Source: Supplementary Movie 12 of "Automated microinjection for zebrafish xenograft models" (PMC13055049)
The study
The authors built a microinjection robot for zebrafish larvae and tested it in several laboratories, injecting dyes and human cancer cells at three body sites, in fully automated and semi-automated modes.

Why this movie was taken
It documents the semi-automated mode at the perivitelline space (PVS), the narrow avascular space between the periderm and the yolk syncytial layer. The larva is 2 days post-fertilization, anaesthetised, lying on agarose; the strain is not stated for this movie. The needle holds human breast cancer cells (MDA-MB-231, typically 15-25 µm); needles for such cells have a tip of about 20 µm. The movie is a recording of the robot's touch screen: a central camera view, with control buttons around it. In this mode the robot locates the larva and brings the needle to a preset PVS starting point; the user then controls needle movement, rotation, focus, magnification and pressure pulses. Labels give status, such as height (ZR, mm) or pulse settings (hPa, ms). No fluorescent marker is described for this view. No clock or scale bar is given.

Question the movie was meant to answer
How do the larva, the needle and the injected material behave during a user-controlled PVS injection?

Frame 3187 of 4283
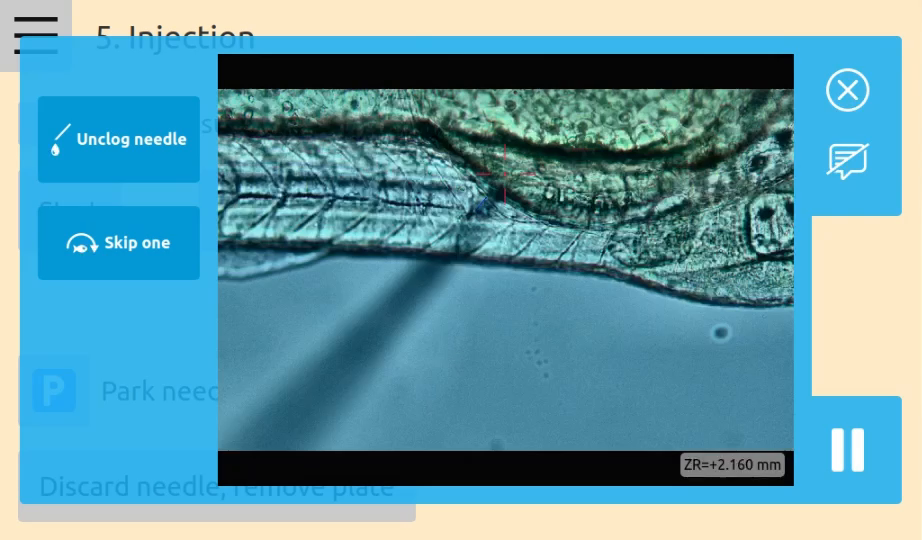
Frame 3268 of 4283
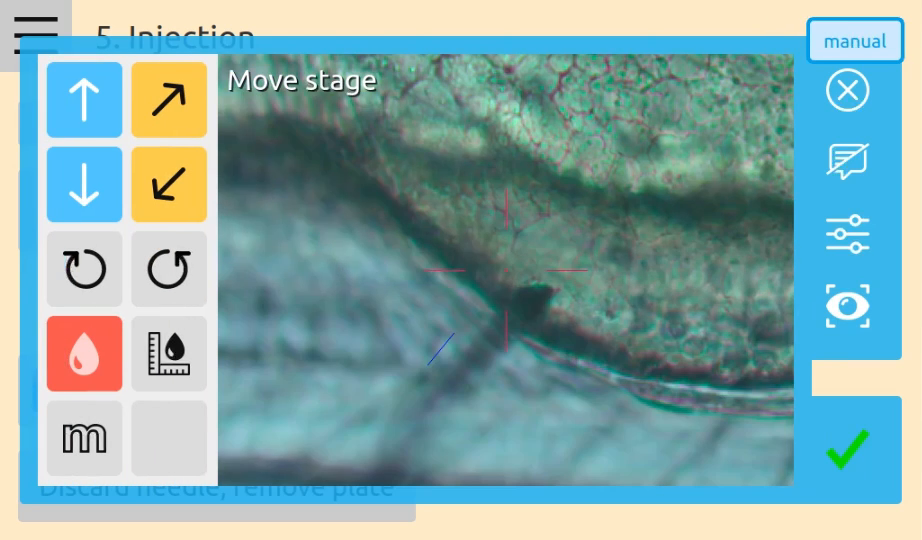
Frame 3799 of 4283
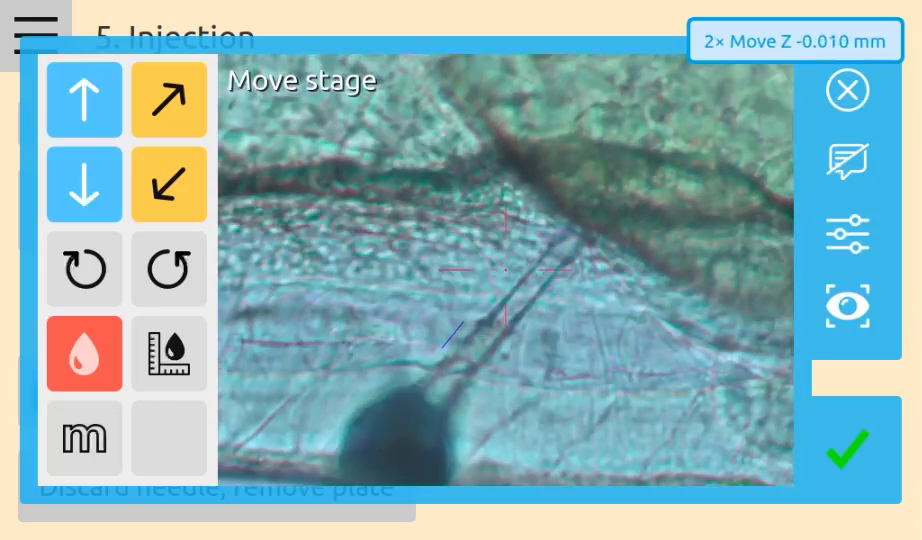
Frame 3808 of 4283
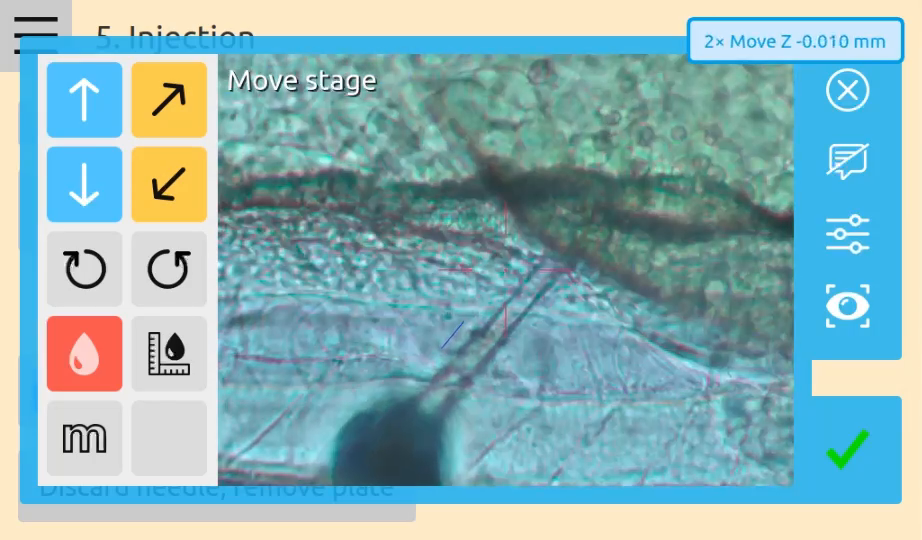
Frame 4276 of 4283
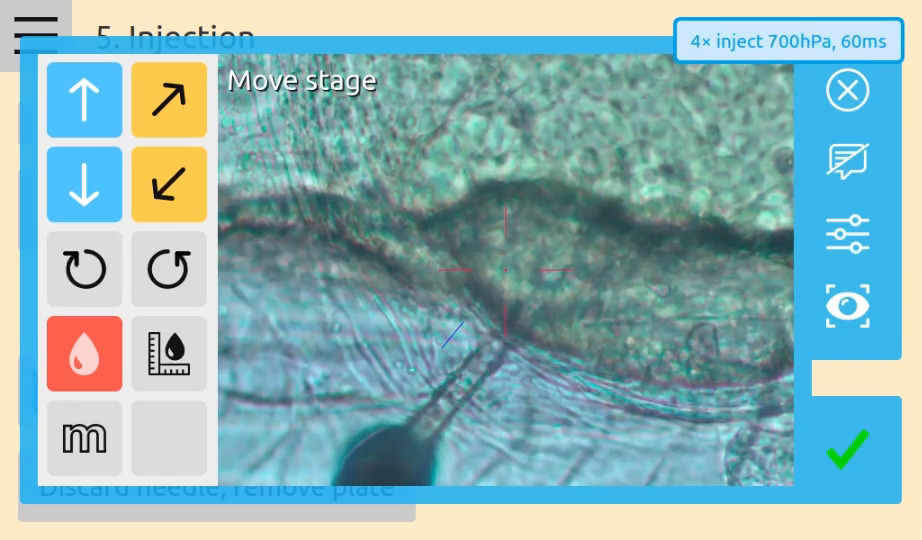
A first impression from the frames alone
Closely spaced skin wrinkles appear after probable puncture, when the needle is backed off. Frames: at 3909 lines near the tip are sparse. By 4031, after upward steps, many fine, nearly parallel lines cross the trunk and continue over the yolk on the tailward side. They stay through 4153 and 4276 while pulses are given. This is after the recoil read as puncture, when loading lines should relax. Established knowledge: a thin, stiffer sheet on a softer base wrinkles along the tension direction when compressed across it. Inference: periderm (perhaps with basal epidermis) grips the glass and is tented as the shaft is raised. That grip could also seal the hole during injection. The wrinkle spacing might give a label-free reading of skin stiffness and tension in a living larva. The skin layer involved is not resolved.

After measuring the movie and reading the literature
Skin folds near needle, confounded by focus
In one larva, fine skin lines beside an injection needle grow clearer as the needle is backed off, but similar lines were there before puncture and refocusing alone can bring them out, so they do not show that the skin grips the glass.

The reader saw fine lines fan over trunk and yolk of the third larva once the needle was backed off, and read them as skin gripping the glass and being tented. The decisive test, changing focus and needle load separately, is not in this movie and could not be run.

The lines are real in this one larva, and they do strengthen after puncture. On the yolk, energy in their orientation rises from 1.8 to 3.2 between frames 3849 and 4033, with the off-axis value flat. On the trunk the ratio of line to off-axis energy rises from 1.1 to about 2.5 in a patch that follows the tissue, and to 1.89 in a fixed patch. The puncture is also sound: the tissue jumps back 8.7 to 23 pixels with no needle command between 3801 and 3809.

But the lines do not first appear on withdrawal. Similar trunk lines lie on the same side before puncture, at 3289 to 3425, with ratios of 2.26 to 2.43. In absolute energy most of those frames are weaker than later ones, so I claim presence, not equal strength. For the yolk the comparison is impossible, because that patch was partly out of view.

Focus is a strong confound. In 4 of 4 places where the operator changed focus with no height step shown, the ratio rose, for instance from 1.26 to 2.33. All four changes went the same way, and the last two brought back only weak lines. The paper puts the top camera in the head that is lowered, so an upward step probably lifts the focal plane; for the manual buttons this is inference.

Focus may not be everything. The lines weaken at successive refocusings during loading, which fits flattening. Some shortening, about 5 pixels, also accompanies withdrawal, against about 15 at the recoil. That leaves tenting possible.

It does not repeat well. Growth on withdrawal was seen in 1 of 4 larvae with a read withdrawal: not in larva 2, nor in two Movie 11 larvae at another focal plane. Lines before puncture were seen in 2 of 4 larvae, one of them by eye only.

I favour surface folds revealed by focus and perhaps by low load, about 50%; focus alone about 25%; tenting about 13%. Sealing and stiffness are untested. The passages and the two figures I opened do not mention the lines. The nearest paper opened, PMC5666232, describes wrinkles around a point load on a synthetic sheet, so little is new here.

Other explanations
1. Focus alone, folds unchanged, about 25%. For: F changes. Against: lines weaken at successive refocusings; yolk lines rise in one orientation.
2. Skin grips the glass and is tented on raising (the reader's account), about 13%. For: growth over upward steps in both ROIs on both tissues (tracked trunk 1.1 to 2.5); about 5 px shortening. Against: similar trunk lines precede puncture; Z also shifts focus; no tent or collar resolved; 1 of 4 withdrawals. Not excluded.
3. Muscle fibres, myosepta or fin-fold rays, about 5%. Against: lines cross trunk and yolk and change direction with needle state; myosepta are seen separately.
4. Sharpening or video compression, about 4%. Overall energy does drop at some steps (3449, 3881, 4017), so single-frame values are unsafe; the lines persist for more than 200 frames.
5. Stretch by the bolus, about 3%. Against: yolk energy 3.2 at both 4033 and 4177 across several pulses.

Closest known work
Nearest opened: PMC5666232 (keyword passages): indenting a floating elastic sheet draws material inward and gives radial wrinkles. Same: wrinkles around a point load on a thin sheet. Differs: synthetic sheet, loading rather than withdrawal.
PMC13055049 (source, opened by keyword): skin retraction at puncture and needle back-off; no wrinkles.
PMC7109029, PMC5741764 (openings only): film-on-soft-base wrinkling under compression. PMC12510664 (opening only): automated pericardial injection.
What is left as new is only that such lines are visible in larval skin beside a needle, in 1 larva measured and 1 by eye. Searches 32-35 and 38-40 returned no such report; they cover titles and abstracts only.

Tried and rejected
Stepwise growth as proof of tenting: rejected, as F changes give comparable changes. My own first claim that trunk ratios before puncture exceed all later ones: withdrawn, true only in the fixed ROI. My claim that larva 1 shows nothing after backing off: withdrawn, its upward steps were not read. Spacing as stiffness: rejected, unstable and uncalibrated. Yolk comparison before puncture: rejected, partly out of view. Movie 11 as negative control: weak, other focal plane. A check failed and was rerun (18). A finer measurement of F changes and of Movie 7 could not run (call limit), so Movie 7 rests on eye only.

